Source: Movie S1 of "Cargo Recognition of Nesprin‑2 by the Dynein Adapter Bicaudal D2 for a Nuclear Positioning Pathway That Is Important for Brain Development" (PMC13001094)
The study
The authors model how the dynein adapter BicD2 binds Nesprin-2, a nuclear envelope protein, test the model by mutagenesis and binding assays, and use single-molecule assays to ask how Nesprin-2 affects dynein.

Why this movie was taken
It is a cell-free single-molecule assay by TIRF microscopy. Bovine brain dynein and dynactin, full-length human BicD2 and a mouse Nesprin-2 fragment (mixed 1:1:1:2, called DDBN) were added to microtubules fixed to glass. Only BicD2 in the complex carries a label (Alexa 488 or Qdot, via biotin-streptavidin); microtubules carry rhodamine. Displayed colours are not explained: the green filaments are presumably microtubules and the red spots labelled complexes. The larger green spots are not explained. Single panel, 447 frames; methods give 100-200 ms per frame, but this movie's exact interval is not stated. Scale bar 5 µm.

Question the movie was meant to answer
How do the labelled complexes behave on the microtubules, and do they stay still, diffuse or travel along them?

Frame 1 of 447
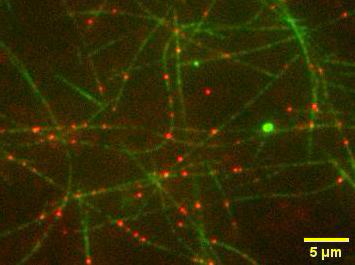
Dynein is the motor that walks toward microtubule minus ends, and here it has been rebuilt outside the cell with its partners. Mammalian dynein alone moves poorly; from other work, it becomes a processive motor when an adapter such as BicD2 clamps it to dynactin. Full-length BicD2 is thought to fold back on itself, its cargo-binding C-terminal region masking the dynein-binding N-terminal part, until cargo opens it. In cells that cargo can be Nesprin-2, which spans the outer nuclear membrane and so couples dynein to the nucleus for migration. The Nesprin-2 fragment replaces the nucleus here, testing whether cargo binding yields moving complexes.

At the start, many labelled BicD2 spots already sit along the crossing, glass-fixed microtubules, several in a row on one filament, so the complexes are probably binding the lattice, presumably through dynein or dynactin. A few spots lie away from any visible filament and may be stuck to glass or on faint microtubules. Brighter spots could hold several complexes. Only BicD2 is labelled, so a spot does not prove that all four partners are present. One frame cannot separate stationary, diffusing and walking complexes, and microtubule polarity is unmarked; ATP-driven walking should appear as sustained one-way travel along a filament.

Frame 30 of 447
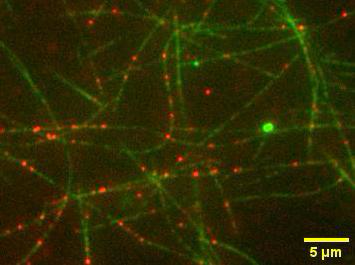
The complexes are exchanging on the microtubules, while many bound ones hold their place. Along the filament running through the central microtubule junction, one complex appears just beyond the junction partway through this interval and then stays put; another spot on that filament fades and brightens again at the same site. Below the junction, two BicD2 signals disappear, one returning briefly near its old position before vanishing again. Arrival fits binding from solution, and loss fits detachment, but photobleaching or, if Qdots were used, blinking could also make signals vanish or return.

Those that persist may be held by dynein or dynactin without productive stepping, or stuck on the lattice. The bright spots away from filaments also stay fixed, so some are probably stuck to glass. On the lower-left filament two spots may have shifted by about half a micrometre, but exchange could look the same. I cannot yet follow one complex through a sustained one-way run.

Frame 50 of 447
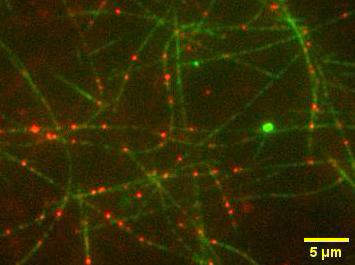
The labelled complexes are still loading onto and leaving the lattice, and those that land mostly hold their site. One binds near the middle of the right-hand microtubule bundle early on and stays, as does another just below the lower-left junction. A complex on the long diagonal filament appears only briefly without visibly moving, fitting a weak encounter that never becomes a run. The brightest left-hand cluster enlarges in place, probably by recruiting complexes.

One tethered complex now starts to move. The BicD2 complex at the bend of the curved central filament sat almost still until about frame 33, then creeps out along the horizontal filament, ending about 0.4–0.5 µm away. It dims for a frame or two but reappears on the same course, so replacement by a new arrival is unlikely. At 100–200 ms per frame that is roughly 0.1–0.3 µm/s, slow but plausible for hindered dynein stepping; slow diffusion is not yet excluded. A second spot farther along the curved filament appears abruptly and is a fresh arrival.

An isolated spot away from visible filaments dims sharply without moving, probably by bleaching or blinking, so fading elsewhere need not mean detachment. Most other complexes look static, as weakly activated, autoinhibited or lattice-stuck ones would.

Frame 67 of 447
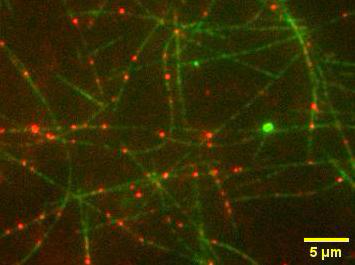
Slow directed movement emerges among complexes that mostly dwell. The complex on the upper horizontal filament advances about 0.45 µm in small steps across the interval, the one that left the central bend creeps on by about 0.3 µm, and another appears on the short upper-left filament at about frame 57 and moves about 0.5 µm in ten frames. They head in different directions while a complex right of the central junction holds its site, so stage drift cannot explain them.

If frames are 100–200 ms apart, these movements run at roughly 0.1–0.5 µm/s. The related complex in which Nup358 replaces Nesprin-2 averaged 0.42 ± 0.26 µm/s [PMC8956292], so dynein stepping is plausible for the fastest and hindered stepping for the others. Without tests of ATP dependence, biased diffusion remains possible.

Binding and loss continue elsewhere. On the horizontal filament near the central junction, complexes appear partway through at two neighbouring sites and stay. Another lands on the lower-left filament while a neighbour vanishes within a few frames, fitting a mix of stable and weak attachments. Others near the lower-left junction dim without moving, so bleaching or blinking may contribute. The left-hand cluster fluctuates in size, weakening my earlier recruitment reading.

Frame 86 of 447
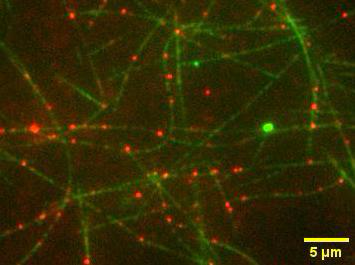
The upper-left microtubule gains complexes at separate sites rather than carrying one along. A second BicD2 signal joins the stationary one there, whose signal ends about half a micrometre farther on, by a slip or replacement. Signals then appear midway and about 4 µm farther toward the horizontal microtubules, and from then on both sites are occupied together. Signal had also appeared briefly near the far site before. One complex passing along would have left the middle site empty, so independent landings explain this better than a run.

Slow movement continues elsewhere. The complex on the short upper-left filament advances until about frame 73, about 1 µm in 17 frames in all, and is then lost. At 100–200 ms per frame that is about 0.3–0.6 µm/s, within the range expected of an activated dynein complex. The one on the upper horizontal filament advances slightly and then stops, whereas the one from the central bend still creeps.

Other complexes turn over without travelling: the pair at the central crossing is lost one after the other, and one below the large left cluster lasts only a few frames. A fixed spot away from any filament brightens again, so label blinking, or variable distance from the glass, probably causes some flicker.

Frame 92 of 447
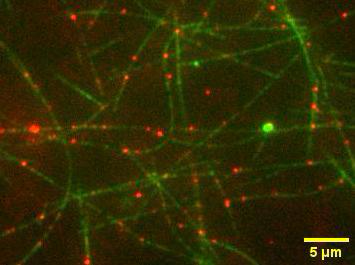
Detachment outpaces binding in places over these few frames, still without a clear run. On the right-hand part of the filament leaving the central junction, BicD2 signals vanish one after another at fixed sites while a farther complex stays. That looks like independent release or loss of label, not a procession of motors.

A complex lands early on the horizontal filament and holds its site; others appear only at the end, too recently to judge. On the lower-left filament, signal appears about 1.5 µm farther out while the original spot is still present, so two complexes are likelier than one that walked. The outer one then shifts slightly back and fades, perhaps a weakly bound complex diffusing.

On the upper-left filament, the near, middle and far sites stay occupied together and the far one dims without moving on, as expected of separate tethered complexes.

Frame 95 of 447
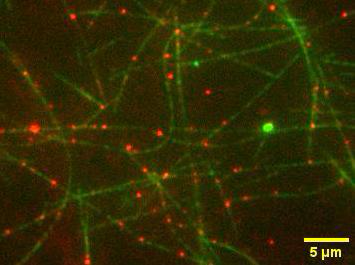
New complexes now land faster than bound ones are lost, and again at scattered sites rather than by walking in. On the filament descending to the lower-left junction, a bright BicD2 spot appears in the last frame, about 4 µm from an earlier complex that dimmed in place. A faint signal lies between them, but reaching the new site from there would take about 2.7 µm in one frame. At 100–200 ms per frame that is over 10 µm/s, far beyond dynein stepping, so a fresh landing is likelier.

Other complexes bind beside the central junction and where the curved filament meets the long diagonal, where one holds its site. The brighter of a pair on the curved filament shifts about 0.4 µm, then stops, consistent with a brief slip or short walk. The right-hand bundle loses one complex abruptly.

The far complex on the upper-left filament stays at its site, so it is probably tethered. An isolated spot off the filaments vanishes and returns in place, so blinking or transient glass contact remains a caveat.

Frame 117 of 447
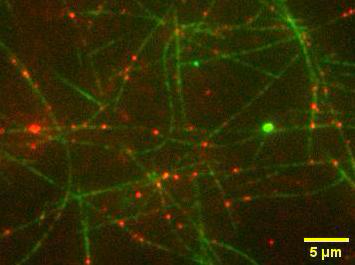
The microtubules exchange complexes mostly at fixed sites, with turnover uneven between filaments, while two complexes creep. The one that left the central bend advances about 0.4 µm more along the horizontal filament and then halts at about frame 115. Since about frame 33 it has covered roughly 1.4 µm one way, about 0.1–0.2 µm/s at 100–200 ms per frame, so hindered stepping now fits better than a chance slip. The complex where the curved filament meets the long diagonal begins to shift too.

The filament descending to the lower-left junction empties: the bright complex that had just landed is gone within four frames and its neighbour disappears soon after, supporting a brief landing. The two bright complexes on the upper part of the curved filament are also lost, within a few frames of each other.

By contrast, a complex lands on the right-hand bundle early and holds its site to the end, about 15 frames. An actively stepping dynein would probably have moved a micrometre or more in that time, so this one looks tethered. The upper-left filament gains complexes beside those already there, while its far one stays put and dims. An isolated off-filament spot dims and recovers repeatedly in place, strengthening the case for blinking or changing distance from the glass.

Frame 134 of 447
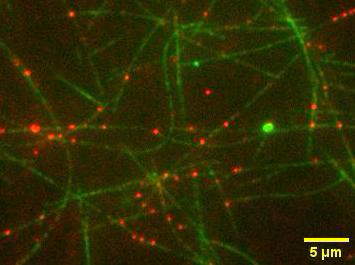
The lattice keeps recruiting complexes, and a slow mover advances among mostly static ones. The complex where the curved filament meets the long diagonal shifts progressively, about 0.4 µm over the interval, while its neighbours hold still. At 100–200 ms per frame that is about 0.13–0.26 µm/s. The related Nup358 complex averaged 0.42 ± 0.26 µm/s [PMC8956292], so this is slow but within its spread; hindered stepping is plausible, and biased diffusion remains possible. Flexing of the microtubule cannot be judged, because the microtubule image shows no change over time and is probably a single still laid under the complexes.

Elsewhere BicD2 still lands and stays. A dim complex already on the long diagonal brightens early without moving, perhaps by gaining a second label. Two settle below the central junction late, and two others appear beside the large left cluster only in the last frame. None can be traced arriving along a filament.

On the upper-left filament, signal at the far site vanishes, returns to the same place, then goes again, as expected of blinking or repeated binding.

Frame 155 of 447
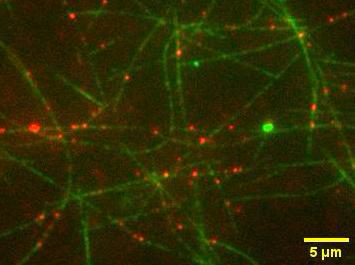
Three complexes now creep while others turn over in place. The one where the curved filament meets the long diagonal advances about another 0.3 µm before slowing. On the filament entering the right-hand bundle from outside, one moves steadily toward the bundle by about 0.6 µm. The complex on the long diagonal, fixed for tens of frames, starts to move at about frame 152 and heads toward the horizontal filament. Their different directions rule out stage drift, so several complexes have probably switched from tethered to slowly motile.

Below the central junction several are lost: two BicD2 signals go early, the brightest vanishes after holding still for at least seven frames, and another farther down dims in place. So the two I described as settling there stayed only briefly.

Complexes also land at the top of the right-hand bundle, on the paired upper microtubules and on the lower-left filaments, then hold their sites for ten frames or more. That fits stable attachment without productive stepping, probably through weakly activated dynein or dynactin alone. A pair beside the large left cluster fades and returns at the same sites, so blinking or rebinding probably inflates apparent turnover.

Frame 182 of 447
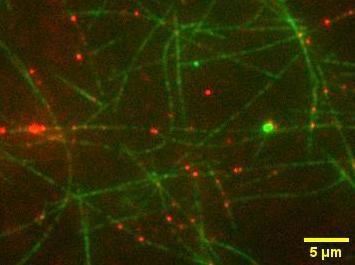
Two complexes travel clearly in this interval, in very different ways. The one that left the long diagonal continues toward the horizontal filament, covering about 1 µm between frames 152 and 163, then stops and is lost near frame 170. At 100–200 ms per frame that is about 0.5–0.9 µm/s, as expected of activated dynein. From frame 168 another BicD2 spot sweeps along the upper horizontal filament toward the upper junction, about 4 µm in four frames, and pauses; weaker signals beyond the junction suggest it may go on. That would be 5–10 µm/s, against about 0.4–0.5 µm/s for related dynein complexes in other work [PMC8956292, PMC4158905], so it is more likely a weakly held complex sliding or diffusing along the lattice, unless the frame interval is longer.

Several long-dwelling complexes let go. The slow mover by the curved filament stops and is lost about midway, the complex on the paired upper microtubules disappears, and a bright one at the central junction also goes.

Two complexes appear on the upper-left horizontal filament and hold their sites, one probably returning to a previously occupied site. On the left descending filament, a neighbouring pair fades and returns in place, which suggests blinking or rebinding. An off-filament site seen earlier brightens again for about 18 frames, so adsorption to glass can look as stable as microtubule binding.

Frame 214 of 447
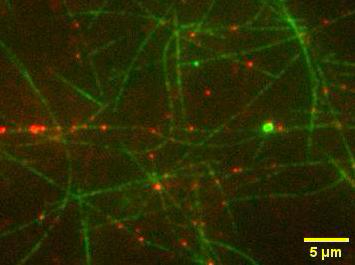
A long-tethered complex suddenly releases and glides. The BicD2 complex where the horizontal filament crosses the right-hand bundle had held its site since the start, then from frame 207 moves along the horizontal filament about 3.8 µm in four frames, visible in each frame, and stops beside another complex. So long immobility does not prove irreversible sticking. At 100–200 ms per frame this is about 5–10 µm/s, roughly ten times the speed of related dynein complexes in other work [PMC8956292, PMC4158905]. Sliding or one-dimensional diffusion on the lattice after the stepping contact lets go is therefore likelier than walking, unless the interval between frames is longer.

Right of the central junction, a signal nearer the junction appears while the original one is still visible, so it is a second complex landing, not a 1.6 µm run. It stays put for about 22 frames. Its neighbour and a close pair farther along do not travel.

Just below the central junction a bright complex binds early and stays at least 21 frames, while a long-held one farther down is released late. The pair on the left descending filament is lost. On the horizontal filament, BicD2 signal repeatedly weakens and strengthens at one site, and two off-filament spots fade and recover in place, so blinking still blurs true dwell times.

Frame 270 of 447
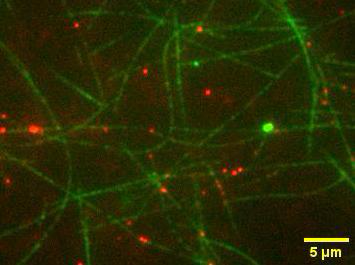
A few complexes look mobile among mostly tethered ones. On the lower filament below the central junction, the BicD2 spot farther up shifts about 1 µm one way over 56 frames, with pauses, while its neighbour holds its site and gains a close partner. From about frame 235 a fainter complex, between two filaments below and right of the junction, also advances about 1.1 µm in 35 frames, perhaps on a microtubule too dim to see. At 100–200 ms per frame these move at roughly 0.1–0.3 µm/s, so hindered dynein stepping is plausible, though biased diffusion could look alike.

Two complexes hop. The one near the upper junction vanishes in the same frame, 245, in which an equally bright one appears 1.3 µm away; the exact coincidence favours one complex jumping, perhaps between neighbouring filaments, over release plus a fresh landing. About the same time, the bright complex just below the central junction shifts about 0.7 µm within a few frames and stops. Such jumps are too quick for dynein stepping.

Right of the junction, signal returns at a site the close pair already occupied, so rebinding or blinking is likelier than a run there. Elsewhere turnover continues: complexes beside the left cluster are lost, and an isolated off-filament spot fades and recovers in place.

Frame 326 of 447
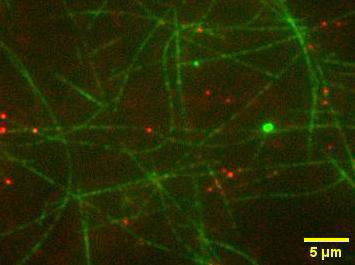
The microtubules lose more complexes than they gain here, and the left-hand cluster comes apart. It stays large for the first nine frames, resolves into two close spots, then becomes one compact spot that holds its site to the end. The cluster therefore probably contained several labelled BicD2 complexes that detached, bleached or blinked off separately, with no sign that they walked away.

The movers now separate into two kinds. The spot on the lower filament below the central junction goes back on itself: it shifts about 1 µm within nine frames, holds, dims, then reappears about 0.6 µm back toward its start. Steady dynein stepping should not reverse like that, so diffusion or replacement is likelier. The fainter complex to its right keeps one direction, adding about 0.9 µm over the interval with a pause on either side of a faster stretch near frame 300; with its earlier travel that makes about 2 µm, the best slow directed movement so far.

On the horizontal filament, the complex that left the central bend creeps on by about 0.3 µm. Right of the central junction, one shifts about 0.6 µm, mostly in one brief slip near frame 312. The bright complex below the central junction is lost by midway.

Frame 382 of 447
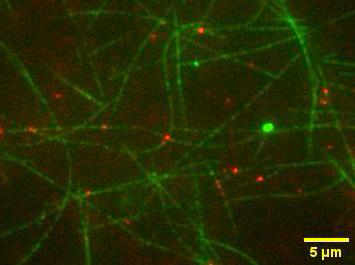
Long-lived binding dominates, while the best slow mover finishes its course. The faint complex below and right of the central junction advances a further micrometre, mostly near frame 340, and reaches the filament to its right, where a bright spot then stays. Since about frame 235 it has covered about 3 µm one way, roughly 0.15–0.3 µm/s at 100–200 ms per frame, which fits slow or interrupted dynein stepping, although no filament is visible along most of its path.

A complex lands early where the curved filament meets the horizontal one and holds its site throughout. Another settles near the lower-left junction about midway and stays, as do those near the upper junction and the pair on the right-hand bundle. An actively stepping dynein should have left in that time; most are probably tethered, weakly activated or lattice-stuck. The complex that crept along the horizontal filament from the central bend is lost at about frame 360, about 2.5 µm from where it began.

Right of the central junction, the complex that had slipped about 0.6 µm now moves about 0.7 µm back, a reversal that favours diffusion or replacement over stepping. On the horizontal filament, one site repeatedly fades and recovers, as expected from blinking or rebinding. Farther left, an apparent shift is a second BicD2 signal appearing beside the original.

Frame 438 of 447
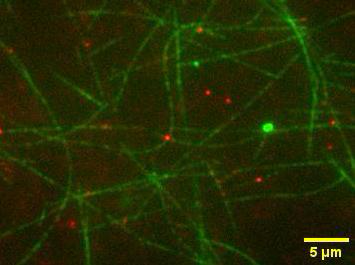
The microtubules shed complexes on the left while a few tethers persist, still without a clear run. On the left horizontal filament, one BicD2 signal fades in place within about 28 frames; another flares, then dims at its site. The complex near the lower-left junction flickers and ends somewhat dimmer without moving, so label flicker, rebinding or bleaching fits better than release.

The complex where the curved and horizontal filaments meet has now held for about 100 frames, roughly 10–20 s at 100–200 ms each, and the one near the upper junction for nearly twice as long since its jump. That is hard to reconcile with active stepping and suggests strong attachment with dynein inactive, or nonspecific sticking.

Right of the central junction, neighbouring signals come and go before disappearing, as expected of exchange or blinking. The right-hand bundle loses its long-lived complex, while another lands nearby and holds for about 19 frames.

Exchange and stationary binding dominate this interval, with far fewer complexes bound than earlier, so there are also fewer that could run.

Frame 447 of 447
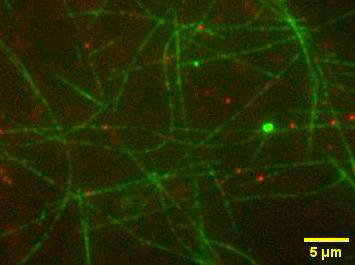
The movie ends with complexes binding, dwelling and disappearing, with no run in these last frames. The tether where the curved and horizontal filaments meet is gone by frame 441, after about 104 frames. A faint BicD2 signal appears then about 1.5 µm up the adjoining filament, but it is lost within two frames, so a brief landing is as likely as a step-off. Long attachment was therefore not permanent, though bleaching could also end it. The complex near the upper junction, held at one site since frame 245, is still there at the end, about 200 frames or 20–40 s at 100–200 ms each.

The complex near the lower-left junction brightens, dims and recovers in place, as expected of label flicker or rebinding. Right of the central junction and at the far right, new complexes land and hold for about 6–8 frames. One off-filament spot, fixed until frame 444, also vanishes.

Overall, these complexes mostly stay still or exchange. A minority crept one way for 1–3 µm at speeds possible for slow dynein, and a few moved micrometres within several frames, too fast for stepping at the stated frame rate.

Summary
In this assay, dynein, the minus-end-directed motor, is combined with dynactin, BicD2 and a Nesprin-2 fragment. From other work, cargo binding opens autoinhibited BicD2 so that it links dynein to dynactin for processive walking [PMC8956292]. At 100–200 ms per frame, the movie lasts roughly 45–90 s.

Labelled BicD2 decorates many microtubules from frame 1, and complexes keep landing, dwelling and disappearing. Most hold their site; one near the upper junction stayed about 200 frames. Several creep: one leaves the central bend at about frame 33 and covers about 2.5 µm by frame 360, another about 1 µm in frames 57–73, another about 1 µm in frames 152–163, and a faint one about 3 µm in frames 235–342. Two move far faster, about 4 µm in four frames (168–172 and 207–211). Bright complexes number about 45 until frame 95, about 25 near frame 200 and about 8 at the end.

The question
Mostly yes. Most long-lasting complexes stay still, and some reverse, as diffusion would produce. About one in ten of those tracked (23 of 221) moved at least 0.6 µm largely one way, in different directions on different filaments, typically at 0.1–0.6 µm/s at the stated frame rate. A related cargo complex averaged 0.42 µm/s [PMC8956292], so slow dynein stepping is plausible, though ATP dependence and polarity are untested and some cases could be biased diffusion. Nesprin-2's effect cannot be judged. The paper's other file, expected by file order to lack Nesprin-2, shows many more smooth runs (149 of 429 by the same criterion, up to about 6 µm). That is the opposite of what activation predicts, so the files may be matched the wrong way round; their identity needs checking.

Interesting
First, a complex tethered for over 200 frames abruptly glided 3.8 µm at about 1 µm per frame. At 100–200 ms that is ten times dynein's usual speed, which suggests sliding on a weak contact, or a longer frame interval. Confidence is high for the movement, low for its cause; an ATPase inhibitor and a recorded interval would separate these.

Second, occupancy falls strongly after frame 95. Complex-channel signal also falls in the other file, so the loss need not be specific to this mixture; bleaching or depletion of free complexes could cause it. Varying laser exposure and replenishing complexes would tell. The microtubule image shows no change over time and is probably a still, so it cannot show whether microtubules persist or flex.

Third, the large left-hand cluster splits into two spots and then one between frames 270 and 326. It probably held several labelled BicD2 molecules; confidence is moderate for multiplicity, low for composition. Counting bleaching steps with Alexa 488 and labelling dynein in a second colour would show whether motors are present.

